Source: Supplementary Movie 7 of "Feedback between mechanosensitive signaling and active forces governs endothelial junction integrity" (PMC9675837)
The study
The authors combine a chemo-mechanical computer model with live imaging of cultured human umbilical vein endothelial cells (HUVECs) to study how contractility, VE-cadherin bonds and actin polymerization act on the contacts between neighbouring cells.

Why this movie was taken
It is one of the drug-treatment recordings. CK-666 inhibits the Arp2/3 complex, which drives polymerization of branched actin networks. HUVECs on collagen-coated glass-bottomed dishes express VE-cadherin (green, the adhesion protein of adherens junctions; GFP-tagged according to the text) and LifeAct (red, reports F-actin). It is a single two-colour view by single-slice spinning-disk confocal imaging. Frames are 1 min apart, with a printed clock running from 0 to 60 min. According to the methods, the drug (100 µM for CK-666) is added during a pause between the ninth and tenth frames, so the first frames are before treatment; a '+CK-666' label is printed in the treated frames. Scale bar 10 µm.

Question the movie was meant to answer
What happens, if anything, to VE-cadherin, F-actin and the borders between neighbouring cells after CK-666 is added, and when?

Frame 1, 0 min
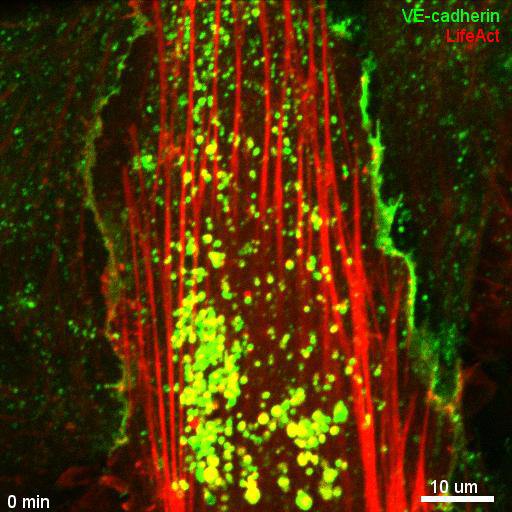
These human endothelial cells hold together through VE-cadherin, whose extracellular domains bind those of the neighbouring cell and whose tail links through catenins to actin. Contractile actomyosin bundles load these bonds. In endothelium generally, Arp2/3-driven branched actin pushes small lamellipodia across the border, and the overlapping membranes form new VE-cadherin adhesions. CK-666 will test how much the contacts depend on that protrusive renewal.

This is the untreated baseline. A strongly expressing, elongated cell lies between two dimmer neighbours and still has long contacts with both. Its thick LifeAct-labelled stress fibres run lengthwise, mostly alongside the junctions rather than ending on them, so much of their tension is probably directed along the borders. One border is a thin, wavy line of weak VE-cadherin mixed with F-actin. The opposite one is richer in VE-cadherin, with short spikes and a broader plaque at a bend, and a diffuse patch farther along, which may be sites of membrane overlap; a single frame cannot show whether they are protruding.

VE-cadherin also fills many intracellular puncta, clustered in part of the central cell. They are probably endosomal, lysosomal or secretory compartments, swollen perhaps by overexpression; their LifeAct-channel signal need not mean actin coats, since autofluorescence or bleed-through could contribute.

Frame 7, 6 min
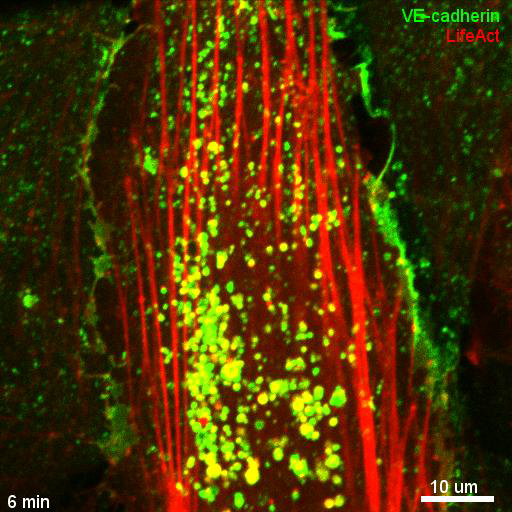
Still untreated, the cells are already remodelling their contacts, so gaps and junction renewal belong to the baseline and cannot be credited to CK-666. On the VE-cadherin-rich border, a small opening appears by about 2 min and widens, most clearly from 4 min. By 6 min a thin VE-cadherin strand bows around it, probably a stretched remnant of adhesion or a retraction fibre. Local tension has probably outpaced bond renewal there, although thin membrane outside the focal slice could still bridge the hole. Just beyond it, the contact holds: its bend straightens and VE-cadherin spreads into a wider band.

On the opposite border, an F-actin-rich bulge flares at 1 min and fades by 2 min; VE-cadherin patches then develop nearby and farther along. This fits short-lived lamellipodia creating membrane overlaps, though Arp2/3 itself is not labelled. The main stress fibres barely change, so the gap needs no wholesale rearrangement of them.

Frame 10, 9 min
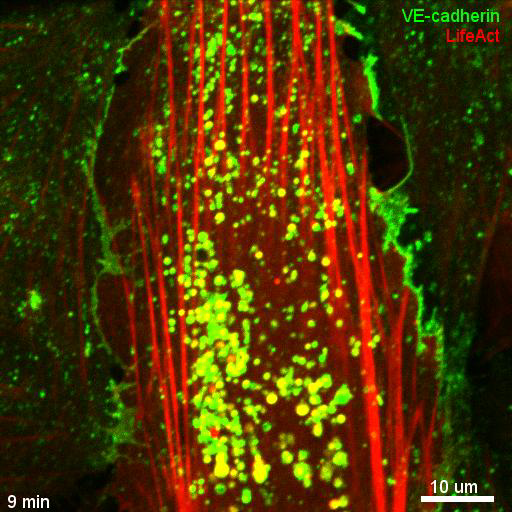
The central cell first tries to reseal the gap, then loses that protrusion. At 7 min its edge pushes an F-actin-rich sheet into the opening, probably a lamellipodium driven by branched actin. By 8 min the sheet has partly withdrawn, before the scheduled drug addition, and by 9 min it is gone, leaving the hole wider while the VE-cadherin strand still spans its far side.

On the opposite border, the junction has already narrowed to a thin, smooth line by 7 to 8 min, with short breaks, so this thinning is baseline remodelling. Between 8 and 9 min, distinct new holes open along it. Over the same step the VE-cadherin-rich border, already tufted below the hole at 8 min, becomes more jagged and stepped, as if membrane had pulled back between surviving adhesions. Stress fibres persist, so contractile load probably does too.

The methods place CK-666 addition in this step, and the field jumps sideways by almost 1 µm here, which fits handling of the dish; no drug label is printed yet. An early drug effect is possible; continued baseline remodelling or the handling itself could also contribute.

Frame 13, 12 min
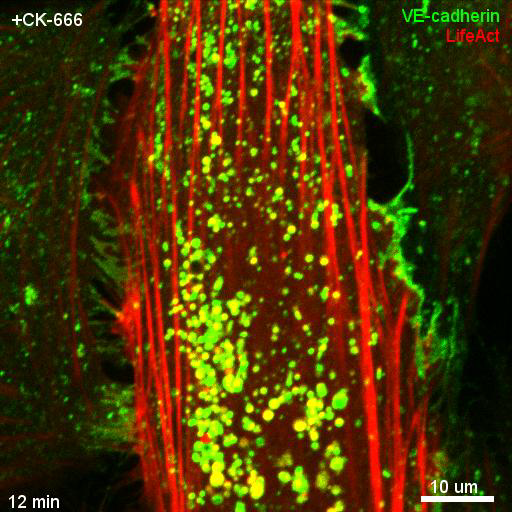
The central cell is now pulling away from its neighbours on both sides, within about three minutes of the first possible drug exposure. On the thinner border, the continuous VE-cadherin line frays at 10 min; by 11 to 12 min the cell's edge has withdrawn about 2 to 3 µm in places. VE-cadherin remains as streaks across the widening gaps, probably surviving adhesions drawn into tethers or retraction fibres.

The stress fibres persist, while F-actin grows denser along the retreating edge up to 12 min, strongest where tethers converge. Probably contractility continues while Arp2/3-driven protrusion no longer refills the lost overlap; the denser actin could be compacted lamella or newly bundled filaments, since CK-666 spares most linear actin.

On the VE-cadherin-rich border, the older hole lengthens, and its VE-cadherin strand still lines the neighbour's edge although its upper end dims. Farther along, the contact splits into strands. On that neighbour's far side, an F-actin-containing sheet, from a third cell or the neighbour itself, dims at 9 min and is gone by 11 min.

Retraction at several borders at once exceeds the local baseline gap, which favours a drug effect, though disturbance during drug addition remains possible.

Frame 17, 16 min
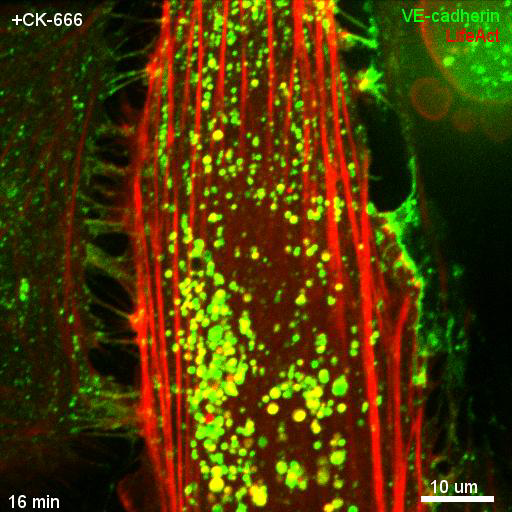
The neighbour across the VE-cadherin-rich border loses its spread shape and rounds up. Its flat, puncta-filled body thins at 13 min. By 14 min its margin has pulled back and carries small LifeAct-lined blebs; by 15 min a tall rounded body with a LifeAct-lined cortex has replaced it, and larger bleb-like spheres lie beside it at 16 min. This probably reflects contraction pulling the cell off its matrix, with pressure pushing membrane off the cortex; injury or early death could look the same. Arp2/3 loss alone need not explain it, and a single cell cannot show that it is a typical drug response.

VE-cadherin stays behind along the central cell, so adhesions or membrane remnants there outlast the retraction. A faint continuation of the VE-cadherin strand outlines the edge of the remnant.

On the opposite border, failure is more gradual: gaps reach roughly 3 to 4 µm and merge between fewer, longer VE-cadherin tethers, with F-actin concentrated at several tether roots. Stress fibres persist, consistent with sustained tension and no visible resealing.

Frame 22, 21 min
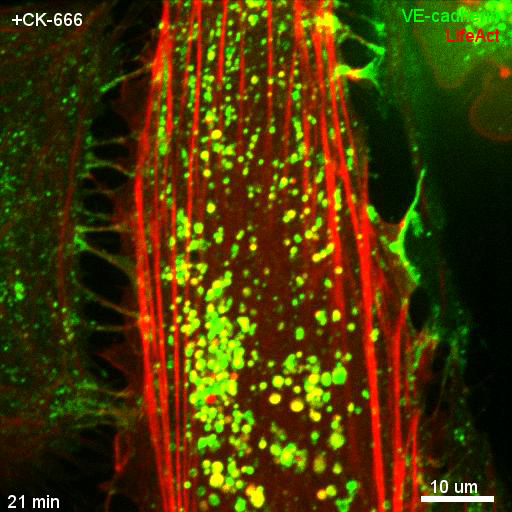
The central cell still cannot rebuild its contacts, but its free edge has not stopped moving. Toward the thinner border, shallow F-actin-poor sheets bulge between the tethers from 18 to 19 min, and some become pointed webs by 21 min; near the end of that border, F-actin-rich folds curl at the edge. Incomplete Arp2/3 inhibition, formin-driven actin or pressure-driven membrane could each produce them. None closes a gap. The spread neighbour's edge now also draws back, so the gap midway along the border widens to nearly 5 µm by 21 min. The remaining VE-cadherin tethers thin and several disappear, while F-actin at some of their roots fades, perhaps because those points now carry less load.

On the other border, VE-cadherin gathers from a branched line into a thick, taut strand, and a new hole opens just beyond it by 18 to 19 min. Surviving adhesions are probably being concentrated as the membrane between them withdraws. The rounded neighbour recedes and its blebs enlarge, so it shows no recovery.

Stress fibres persist, and intracellular VE-cadherin puncta jostle without a clear net change, giving no sign of massive internalization.

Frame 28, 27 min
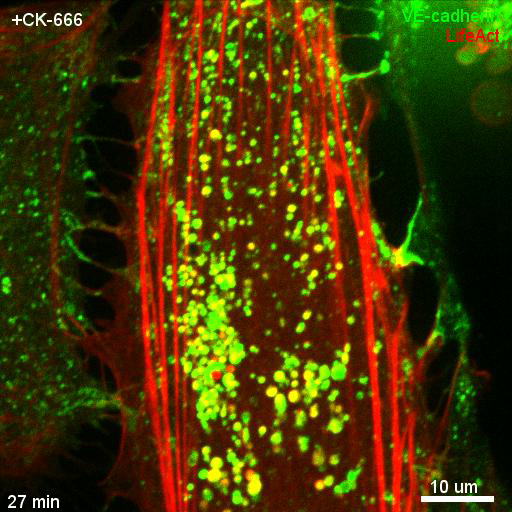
The central cell can still move membrane forward, and in one place it now bridges a gap. Toward the thinner border, a pointed web broadens from about 22 min, reaches the neighbour at an F-actin-rich tip by 23 to 24 min, and is still joined to it at 27 min. This first bridge since treatment shows that protrusion is not abolished, whether through formin-driven actin or residual Arp2/3 activity; in purified proteins, CK-666 fails to block branching by ArpC1B-containing complexes (PMC11316031). VE-cadherin does not visibly build up there, so a mature adherens junction is not evident. Elsewhere along that border, gaps persist between thin tethers and widen to about 6 to 7 µm midway along, more because the neighbour's edge retreats than because the central cell's does.

On the other border, the thick VE-cadherin strand collapses mainly after 24 min into a compact, F-actin-rich node, while the hole beyond it enlarges. Probably, pulling concentrates load and surviving cadherin bonds at fewer points. The broad contact farther up narrows to a tether, and a curled F-actin protrusion at 26 min shrinks without crossing the hole.

Stress fibres persist, and the rounded neighbour, still blebbing, does not respread.

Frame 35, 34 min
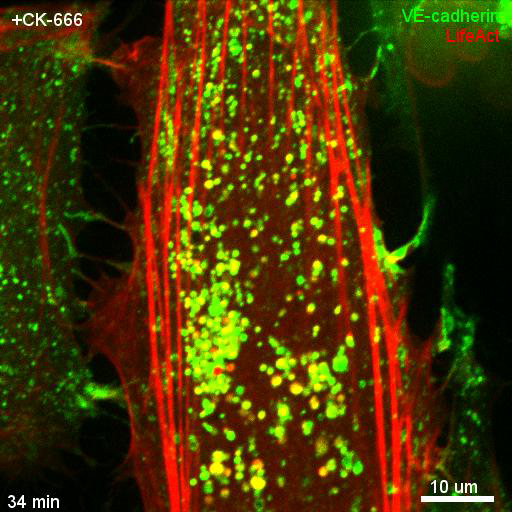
The neighbour's remnant now breaks along the VE-cadherin-rich border, so load there falls on fewer attachments. By about 30 min its lower piece has lost the link to the VE-cadherin node and ends freely at that end, opening the enclosed hole into cell-free space; lower down, a VE-cadherin- and F-actin-containing contact still ties this piece to the central cell. The node stays attached to the central cell, and the strand leading from it bends into a curve, probably because it has lost that sideways pull. The broad upper VE-cadherin tether thins and bends but holds.

Toward the other neighbour, the central cell keeps its bridge and widens it into a spiked, F-actin-containing sheet. Farther up, a second sheet spreads, with an F-actin-rich fold by 34 min beside a surviving tether. Protrusion persists, through residual Arp2/3 or formins, but VE-cadherin does not line the bridge. Between the two sheets the neighbour's edge keeps retreating while the central cell's stays nearly fixed, so the gap nears 8 µm. Below the bridge, the once diffuse VE-cadherin contact condenses into a short, thick band, probably clustering as the gap around it grows.

Stress fibres and intracellular puncta show no clear net change.

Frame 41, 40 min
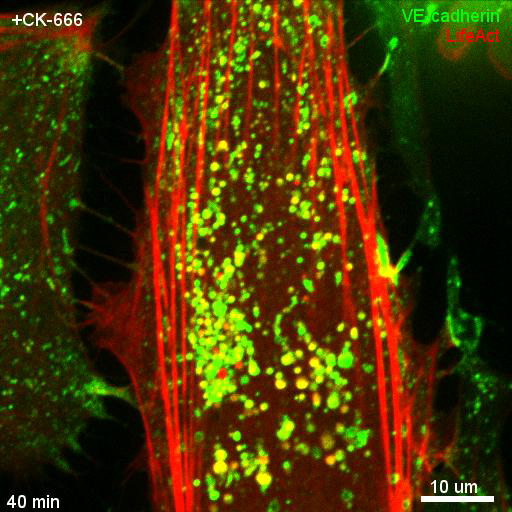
Links to the spread neighbour are being thinned and straightened, while the rounded neighbour's remnant begins to respread. Toward the spread neighbour, the bridge does not mature: from about 35 min its sheet narrows into F-actin spikes that barely reach the neighbour by 38 to 40 min. VE-cadherin streaks along this border shorten, leaving fine, straight tethers, and the thick band stretches into a tapered one, consistent with continued pulling. The upper sheet curls at its fold at 35 min, then loses it without crossing the gap.

On the other side, the strand leaving the node thins to a spur and a faint link, and the upper tether straightens. From about 34 to 36 min the remnant broadens toward the central cell as a dim, VE-cadherin-containing sheet, and a faint, thin veil of membrane spans part of the upper hole. This partial refilling, probably respreading along the remnant, is not yet a junction. Lower down, the central cell's contact splits into filaments around small openings.

Inside the central cell, a VE-cadherin tubule lengthens from about 38 min, probably endosomal membrane drawn along microtubules; it shows continuing traffic, not its destination. Stress fibres persist.

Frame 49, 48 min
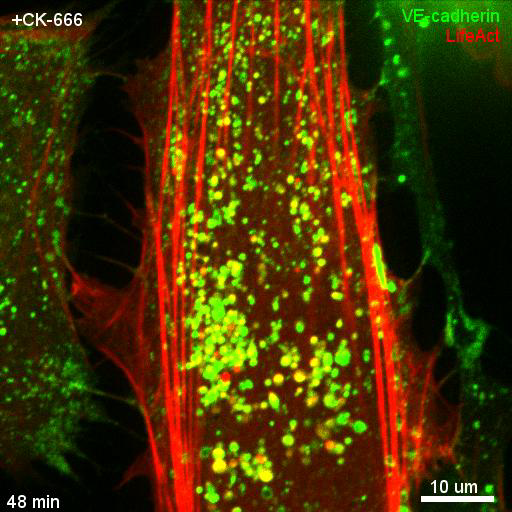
Both the central cell and the rounded neighbour's remnant now push membrane back into gaps. Toward the spread neighbour, the sheet that had shrunk to spikes respreads at 41 min and by 42 min abuts the neighbour along a broad front. It narrows again from about 44 min but keeps touching through 48 min, while F-actin-rich folds sweep over its corner at 46 to 48 min. No VE-cadherin visibly builds up. This second cycle suggests that residual Arp2/3 or formin-driven actin can restore contact. Nearby, the VE-cadherin band is already a thin strand by 41 to 43 min and then fades, while its neighbour-side patch becomes diffuse, probably as load is released or bonds are lost. Farther up, the gap stays wide.

On the other side, the remnant rejoins its free lower piece by about 43 min, enclosing the opening again. Its dim VE-cadherin-containing sheet keeps spreading and at about 45 min meets a short VE-cadherin spur on the central cell, splitting the upper hole. The strand from the node thins to a fine link, leaving an elongated plaque beside a stress fibre. Lower down, the central cell extends an F-actin-rich sheet toward the remnant.

The VE-cadherin tubule shortens into fragments, through fission or leaving focus. Stress fibres persist.

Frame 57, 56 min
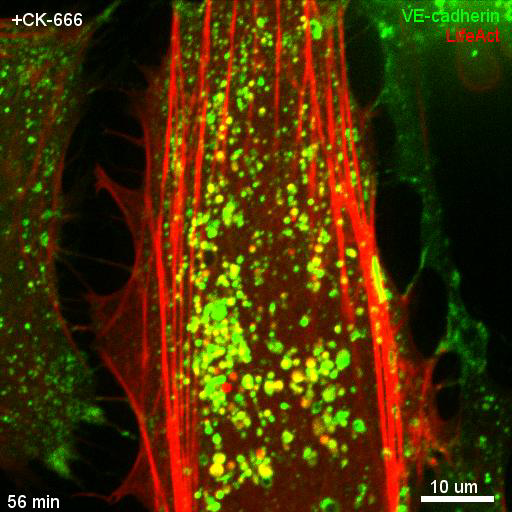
The central cell again fails to turn protrusion into a lasting contact with the spread neighbour. The second bridge thins to one or two points by 49 to 51 min and then withdraws, leaving a blunt, F-actin-edged sheet joined only by fine threads. The neighbour's edge keeps drawing back and becomes a smooth concave arc lined with F-actin, consistent with tension carried along a free edge. Its VE-cadherin gathers into a dense patch and a short, VE-cadherin-tipped spike lower down, without forming a continuous border. Just above the bridge, a new spike sprouts at about 50 min and grows into a curved, F-actin-tipped horn that does not reach across. Residual Arp2/3 or formins could build it.

On the other side, the lower contact between the central cell and the rounded neighbour's remnant thins to a faint thread at about 51 to 54 min, then thickens again at 55 to 56 min as VE-cadherin-containing membrane and F-actin meet there. New adhesion is possible, but it is too recent to call a junction. Farther up, short VE-cadherin-bearing filaments keep the remnant's sheet linked to the central cell. The VE-cadherin plaque shortens slightly beside its stress fibre, and its fine strand still holds.

Stress fibres persist, and intracellular puncta shuffle without clear net change.

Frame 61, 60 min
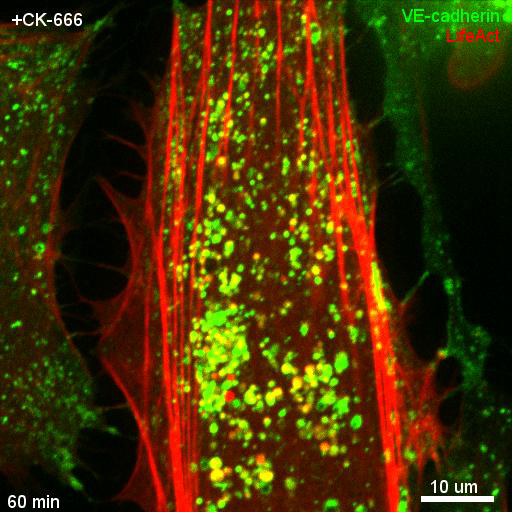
The central cell ends the hour without rebuilding a continuous junction with either neighbour. Toward the spread neighbour, it keeps withdrawing its protrusions: the curved horn thins and its F-actin-rich tip fades, the blunt sheet pulls back slightly, and a pointed web lower down shortens. Fine threads still cross the gap, now about 9 µm wide midway along, probably retraction fibres or residual adhesions; the neighbour keeps its F-actin-lined concave edge.

Toward the rounded neighbour, several narrow links persist. The reinforced lower contact gains a compact spot of VE-cadherin and F-actin at 60 min, and VE-cadherin lines part of the thread crossing the narrowing opening below it. Farther up, fine VE-cadherin-bearing filaments still join the remnant's sheet, and the plaque's strand holds. These may be adhesions, but a few minutes cannot establish a mature junction.

Stress fibres and the intracellular VE-cadherin pool persist. Across the hour, the central cell probably retained tension and kept some protrusion but rarely sustained contact, consistent with Arp2/3 supporting junction renewal. Pre-treatment gaps, the ambiguous drug-addition step, the neighbour's rounding and the lack of a control within this movie limit that conclusion.

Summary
Endothelial cells hold together through VE-cadherin bonds linked to actin. Actomyosin loads these bonds, and Arp2/3-driven junctional lamellipodia, which CK-666 blocked in other endothelial cultures (PMC5738342), form new VE-cadherin adhesions. Before treatment, the central cell had long contacts with both neighbours, but from 2 to 8 min a local gap opened, a brief protrusion failed to reseal it, and the opposite border thinned. Holes and jagged edges appeared at 9 min. At 10–12 min, the first labelled minutes, the central cell retracted 2–3 µm in places, leaving VE-cadherin tethers. One neighbour rounded and blebbed at 13–16 min, leaving an attached remnant. Later the spread neighbour's edge did most of the retreating, so that gap reached about 9 µm midway along, while VE-cadherin on the remnant's side condensed into a node. Protrusion continued: bridges to the spread neighbour formed at about 23 and 42 min, but both withdrew. The remnant respread from about 34 min and kept narrow VE-cadherin-containing links to the central cell. Lengthwise stress fibres and the central cell's VE-cadherin puncta remained throughout, so tension probably persisted while continuous junctions were not renewed.

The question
This movie answers it partly. After CK-666, continuous VE-cadherin borders become streaks and tethers within about three minutes (compare 0, 9 and 12 min), then wide gaps (27, 40 and 60 min). F-actin condenses along the retreating edge, peaking near 12 min, while stress fibres persist and protrusions still form but rarely hold. The central cell's intracellular VE-cadherin shows no clear net change, though one focal slice cannot exclude internalization. The paper's other CK-666 recording (Movie 6) supports a drug effect: its border becomes a comb of VE-cadherin streaks with gaps by about 14–19 min, more slowly and without a cell rounding in view. Gaps are not unique to the drug, however. In an untreated recording (Movie 1), gaps open from about 20 min, but F-actin ruffles cross several of them and a VE-cadherin line reappears before some reopen. The clearest contrast is therefore failed VE-cadherin renewal. The borders here changed across the drug-addition step, and there is no vehicle control or washout; two recordings with the ROCK inhibitor Y27632 show no such early retraction after their addition step, though that drug also lowers tension.

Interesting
1. Protrusions reach the spread neighbour at about 23 and 42 min without visible VE-cadherin build-up, then withdraw, whereas untreated ruffles in Movie 1 leave a VE-cadherin line. Touching may not suffice for adhesion, or the remaining actin may be the wrong kind; CK-666 does not block branching by ArpC1B-containing Arp2/3 in purified proteins (PMC11316031). The observation is secure, the cause uncertain. Test: label Arp2/3 and α-catenin, compare inactive CK-689 and CK-869, and add a formin inhibitor.

2. VE-cadherin collapses from a branched contact into a node (24–27 min), then an elongated plaque lying along a stress fibre (48–60 min); Movie 6 shows a similar collapse into a node. Tension may gather and align surviving adhesions, or this may be retained membrane without bonds. Confidence is moderate for the shape change, low for the mechanism. Test: a VE-cadherin tension sensor, vinculin labelling, and laser-cutting the fibre.

3. One neighbour rounds and blebs at 13–16 min, yet its remnant spreads a VE-cadherin-containing sheet from about 34 min, rejoins a detached piece by 43 min and touches the central cell again at about 45 min. This could be contraction-driven detachment with partial respreading, or injury. Confidence in the cause is low, from one cell. Test: many cells with viability and caspase reporters, vehicle addition, and ROCK inhibition.

